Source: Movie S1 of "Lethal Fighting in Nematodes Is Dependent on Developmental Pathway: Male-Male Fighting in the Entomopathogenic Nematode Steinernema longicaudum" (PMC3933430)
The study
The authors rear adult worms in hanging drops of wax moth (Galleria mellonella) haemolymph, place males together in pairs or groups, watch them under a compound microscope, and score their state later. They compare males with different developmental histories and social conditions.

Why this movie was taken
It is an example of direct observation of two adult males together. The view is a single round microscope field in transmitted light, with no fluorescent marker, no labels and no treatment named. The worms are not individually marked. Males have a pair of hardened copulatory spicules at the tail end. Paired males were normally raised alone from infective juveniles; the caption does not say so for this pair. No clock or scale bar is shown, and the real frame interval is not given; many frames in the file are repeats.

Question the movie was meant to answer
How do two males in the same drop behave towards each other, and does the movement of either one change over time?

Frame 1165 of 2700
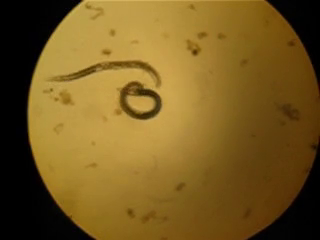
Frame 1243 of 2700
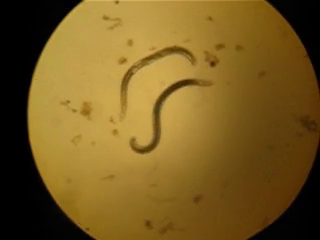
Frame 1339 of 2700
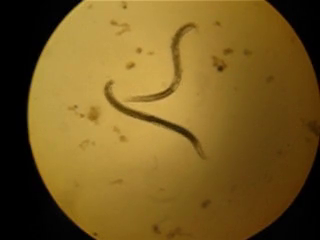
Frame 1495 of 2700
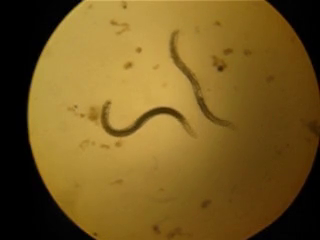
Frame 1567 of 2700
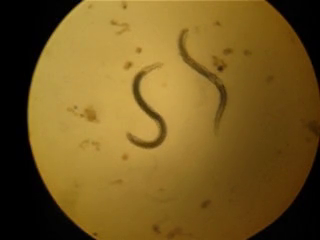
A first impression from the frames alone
Lasting partial loss of movement: the tail half goes quiet and flattens while the head half keeps swinging. The front half sweeps to both sides until the end (1675, 1753, 1925, 2002, 2233, 2387, 2618), while the hind half goes from an arch to a shallow curve to nearly straight. Nematode body-wall muscle is driven by motor neurons along the cord, so whole-body fatigue, cold or low arousal should affect the front too. A local fault fits better. Flattening instead of a fixed tight hook suggests that ventral tone was lost, not that contraction locked. The quiet half is the half that was wound into the grapple. The cause is inference.

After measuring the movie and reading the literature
Beaten male worm loses its rear half
After a rival's tail lets go of it, one male worm stops bending roughly the rear two fifths of its body, which relaxes from a tight hook to a shallow curve while the front keeps sweeping widely but more slowly; the authors' own caption already reports the rear paralysis.

Two male Steinernema longicaudum share a drop; their tails wind together at about frames 265-510 and separate. Does the paler male then lose movement only in its rear?

The tests that would settle the cause cannot be run: nobody prodded or stained this worm, followed it later, or filmed an unfought pair throughout. The other movies do not repeat the pattern either: 0 of 3 show a still, relaxing rear with a strongly swinging front. In 3 of 3 the victim loses movement over most of the body and stays bent or hooked (S2 judged by eye).

In this one animal the observation holds. Before the fight its rear bend varied by 70 degrees (SD). After release it still coiled; at about frames 940-1085 it held an almost fixed hook of some 240 degrees, opened by about 1130, and slowly relaxed to about 40 degrees. At the end the rear varied by 7 degrees and the front by 70. The boundary lay at 0.53-0.60 of body length over the last 1200 frames. The rival, measured with the same code in the same frames, kept strong rear bending, so clock, focus and segmentation faults are unlikely.

The interpretation is only partly right. A held hook came before the flattening, so 'lost tone, not locked contraction' fits only the later stage. The front is not untouched: intervals between sweeps grew from 15-55 frames (n=10) to 50-115 (n=8), while bending speed fell by about half. That slowing has limits: few usable pre-fight cycles, one worm, and only three intervals on each side for the rival, whose intervals also lengthened somewhat while its bending speed rose.

The best explanation is the paper's: partial paralysis inflicted by the grapple. Order and place are seen; cause is inferred, supported by 36 single males of which none was paralysed or dead at 24 h. Local muscle or motor-neuron failure is preferred but untested. A mid-body cord lesion, spreading damage and quiescence stay open; C. elegans work gives evidence both for and against a mid-body lesion.

The source paper states the result: the Movie S1 caption says the victim gradually ceases to move its posterior, until only the anterior third moves normally. Methods define paralysis as stillness of part of the body; Figs 2-4 show or count such males. What remains as new is measured detail from one worm. The finding is real but already reported.

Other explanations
(1) Spreading damage, leakage or a transferred agent acting first at the tail: about 20%. FOR: gradual onset, front slowing. AGAINST: boundary stays near 0.53-0.60 for 1200 frames; no leakage resolved at this image size. Untested.
(2) Cord interruption near mid-body: about 15%. FOR: steady boundary. AGAINST: C. elegans tails can keep their own rhythm when anterior muscle or neurons are silenced (PMC5780042); both sides of a cut cord could convulse in a C. elegans mutant (PMC7930185). However, illuminating body coordinates 50-65 in worms with light-silenced muscle substantially paralysed the tail, which speaks FOR a mid-body lesion. Different species. Untested.
(3) Quiescence or feigned stillness: about 8%. AGAINST: the front continues. The rival's touches restored no rear looping in the frames seen, but no controlled prod was given.
(4) Whole-body fatigue or cooling alone: about 4%. FOR: front slowing. AGAINST: the rear stops while front amplitude stays, and the rival's bending speed does not fall after the fight.
(5) Artefact of segmentation, repeats or focus: under 2%. The same code recovers strong rear bending in the rival.

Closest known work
Nearest, opened: PMC3933430 (source): same movie, same worm, same rear paralysis. What is left as new is only measured detail from one worm: the held hook before relaxation, the boundary at 0.53-0.60, and a slower front that the caption calls normal. PMC5780042 (opened, passages): regional muscle or motor-neuron silencing in C. elegans uncouples head and tail; neck silencing slows the head but speeds the tail; experimental, no fighting. PMC7930185 (opened, passages): cord cuts in a convulsing C. elegans mutant; no fighting. PMC4103683 (not opened; search summary): male lethargy after copulation in C. elegans, a possible parallel for quiescence. Searches 19, 21, 25 and 26 listed no other paper on fighting paralysis in Steinernema; work outside this open collection was not seen.

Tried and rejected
Clock or repeated-frame artefact: no two neighbouring sampled frames were identical, and the rival's bending speed does not fall after the fight. Front spared: rejected. Contraction never locked: rejected. Advancing paralysis: only 0.60 to 0.53, threshold-dependent. 'Two- to threefold slowing' and 'the rival does not slow' (my first version): narrowed, because bending speed falls by about half at most and the rival comparison has only 3 intervals on each side. A stricter threshold leaves only 1 interval at 1500-1900, so that window is weak. Passive rear motion: correlation of front with residual rear bend is -0.28, not decisive. S2 victim tracking failed. Coiled or touching frames were dropped, mainly early, so early tight hooks are under-sampled.

